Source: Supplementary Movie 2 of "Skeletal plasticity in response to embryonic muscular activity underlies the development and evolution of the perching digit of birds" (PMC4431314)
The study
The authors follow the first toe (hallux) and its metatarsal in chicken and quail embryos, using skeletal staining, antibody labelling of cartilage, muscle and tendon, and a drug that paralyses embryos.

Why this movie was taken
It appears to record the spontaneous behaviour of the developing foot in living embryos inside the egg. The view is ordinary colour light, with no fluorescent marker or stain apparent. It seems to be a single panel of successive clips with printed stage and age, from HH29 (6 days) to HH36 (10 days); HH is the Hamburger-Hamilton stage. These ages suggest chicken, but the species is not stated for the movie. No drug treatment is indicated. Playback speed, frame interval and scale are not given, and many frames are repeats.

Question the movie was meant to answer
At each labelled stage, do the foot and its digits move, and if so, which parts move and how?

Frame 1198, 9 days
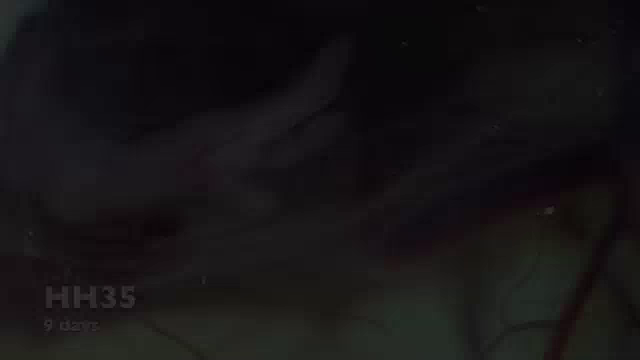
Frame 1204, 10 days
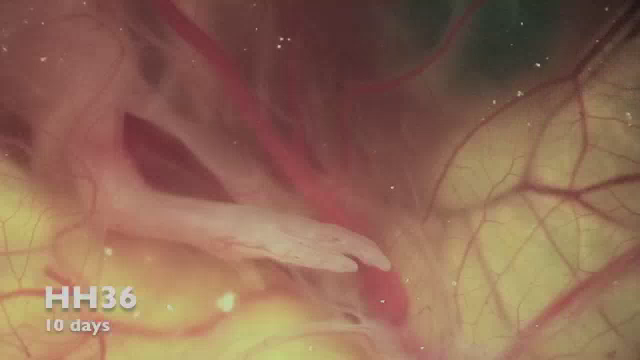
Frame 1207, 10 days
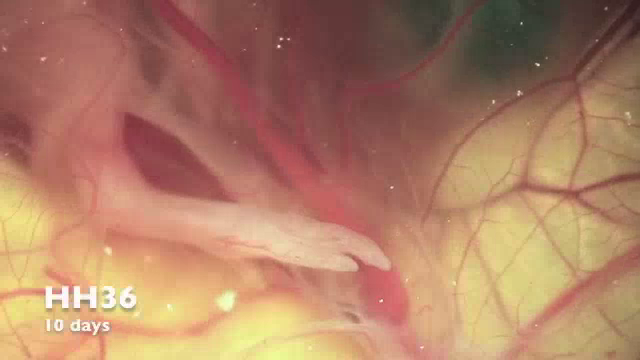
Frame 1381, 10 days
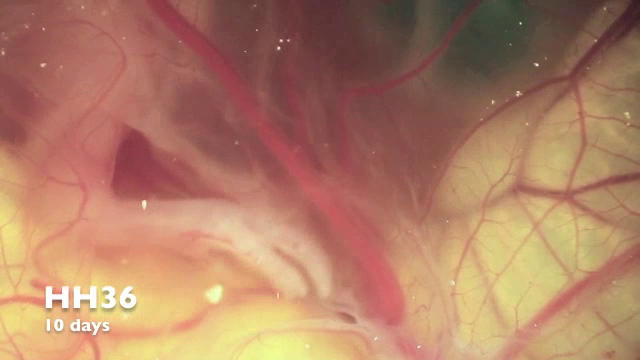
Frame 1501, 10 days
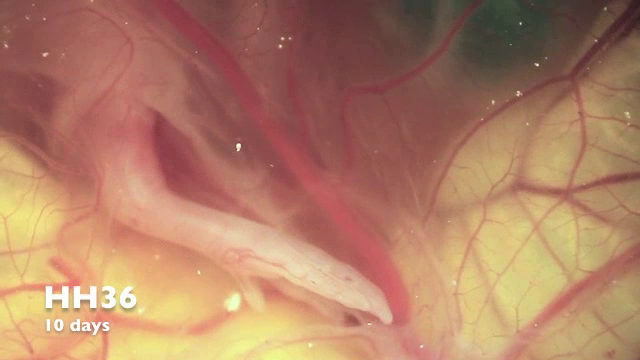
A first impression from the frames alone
The probable hallux appears to stick out when the front toes are straight and lie closer when they curl, like a rudimentary grasp. Frames: the short digit points steeply away from the foot when the front toes are straight (1264, and again 1501), but lies closer to the foot's line in the lifted pose with curved toes (1303). The notes mention the steep pointing but not the possible match with front-toe posture. Inference: hallux and front toes could be opened and closed together, by shared neural drive, tendon linkage or fluid drag. This would be the hallux loading the study cares about. Only a few views support it, the digit is small, its identity is probable rather than certain, and foot roll could mimic the angle change.

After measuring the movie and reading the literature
Embryo's back toe seems to grasp, mostly illusion
In one ten-day chick embryo the small back toe looks as if it folds in when the front toes curl, but measured against the foot its visible angle hardly changes: the foot turns and the front toes move towards it, and one view cannot show whether the back toe also bends in depth.

The test that would settle this, a second view or muscle recordings, cannot be run here. The first reader proposed that the short back toe of the HH36 (10-day) chick sticks out when the front toes are straight and folds in when they curl, like an early grasp.

The contrast is visible. The hallux points down in the picture at 55 degrees at frame 1264 and 62 at 1501, but only 36 at 1303. However, the foot turns too: the metatarsal segment tilts +11 and +18 degrees in the first two frames and -12 in the third. Measured from that segment, the hallux sits at 44, 44 and 49 degrees, or 44, 44 and 41 on a coded second reading. Across 21 frames front-toe flexion ranged over 60 degrees, yet hallux angle did not follow it (rho 0.25, then -0.19). In all three measured frames from 1312 to 1321, with flexed toes, the hallux is more open than at 1264 or 1501. Overlays aligned on the metatarsus agree. The gap does close, from about 35 to 1 degree, because the front toes come towards the hallux.

One count leans the other way: in the coded reading the angle changed as predicted in 5 of 7 changes of pose, by 2-7 degrees; in the first reading it did so in 1 of 7. Reading error is about 6 degrees, so a small movement is not excluded.

At HH35, where the paper reports only extension, projected hallux angle scatters as much (43 +/- 7 degrees, 13 frames).

A different posture-linked change survives. When the toes curl, hallux base and tip lie about 8 pixels nearer the ankle relative to a skin vessel, in 5 of 7 pose changes. I found this after looking. It could be flexion in depth, since the ventral side of the hallux faces laterally at this stage. It could equally be tilt: the toes fan apart in many of those frames, projected length does not shorten, and at HH35 tip position varies over 15 pixels without toe flexion.

The paper already states that flexion of the digits, including the hallux, starts at HH36, citing this movie. It plots no angles or coupling. Adult flexor tendons are known to be interconnected.

Conclusion: the pose contrast is seen in one embryo; reading it as a hallux angle change is most likely a reference-frame effect (about 75%). Whether the hallux also flexes in depth, and whether nerve, tendon or drag would move it, is untested.

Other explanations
1. True hallux flexion with the other digits, mainly in depth. About 40% that some is present; compatible with the main explanation. FOR: the paper says digit flexion including the hallux starts at HH36 and cites this movie; at HH36 the ventral side of the hallux faces lateral, so flexion seen from the medial side could run along the line of sight (inference); tip and base shift proximally with curl, 5 of 7 transitions. AGAINST: no projected shortening (33 vs 32 px), no reproducible angle change, 2 of 7 transitions without the shift.
2. Foot roll or pitch moving hallux and skin vessel by parallax. About 55% as the cause of the proximal shift. FOR: digits separate and the hallux looks blunt in curled frames, tapered in straight ones; a 15 px range of tip position occurs at HH35 without toe flexion. AGAINST: the shift persists given digit separation (partial rank correlation -0.69) and in ten frames with little separation (rho=-0.80), although separation is a poor measure of pitch; the HH35 shift is unrelated to posture.
3. Shared neural drive or tendon linkage: untested; no muscle recording.
4. Fluid drag, about 10%. Blurred fast frames have unreliable angles (1369: 63 vs 50 deg blind). Not tested against speed.
5. Opposite foot, about 3%; the web joins it to the near foot.

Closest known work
PMC4431314 (source, opened) is the nearest: same clip; states qualitatively that digits including the hallux begin to flex at HH36. It does not measure hallux angle against toe curl. Left as new: only the negative angle measurement and an unexplained 8 px shift.
PMC2700958 (opened at passages): leg muscle recordings at E15-E20, citing flexor-extensor synergies and joint excursions at E9. Same: coordinated embryonic leg movement. Differs: later ages; no hallux in the passages read.
PMC4448815 (opened at passages): adult bird feet; deep flexor tendons including flexor hallucis longus are interconnected in various ways that couple toe actions. Same: the proposed linkage. Differs: adult mechanics model.
PMC5292730 and PMC6158208 (openings only): embryo movement affects limb and tendon.
No paper plotting embryonic hallux against front-toe posture surfaced in six searches, limited to open titles and abstracts.

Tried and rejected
Image angle as evidence: rejected, it follows TMT rotation. Projected hallux length as a sign of flexion: no relation to toe curl. HH35 as a repeat: no toe flexion there; angle and tip-position scatter are comparable, so it served as a control (single, unblinded reading). Ankle-corner landmark as an independent pitch measure: inspected, too soft to use. Blind-pass image angle versus TMT (r=0.96) not used, because it contains the TMT angle by construction. Automatic hallux segmentation not attempted, contrast over yolk being too low.

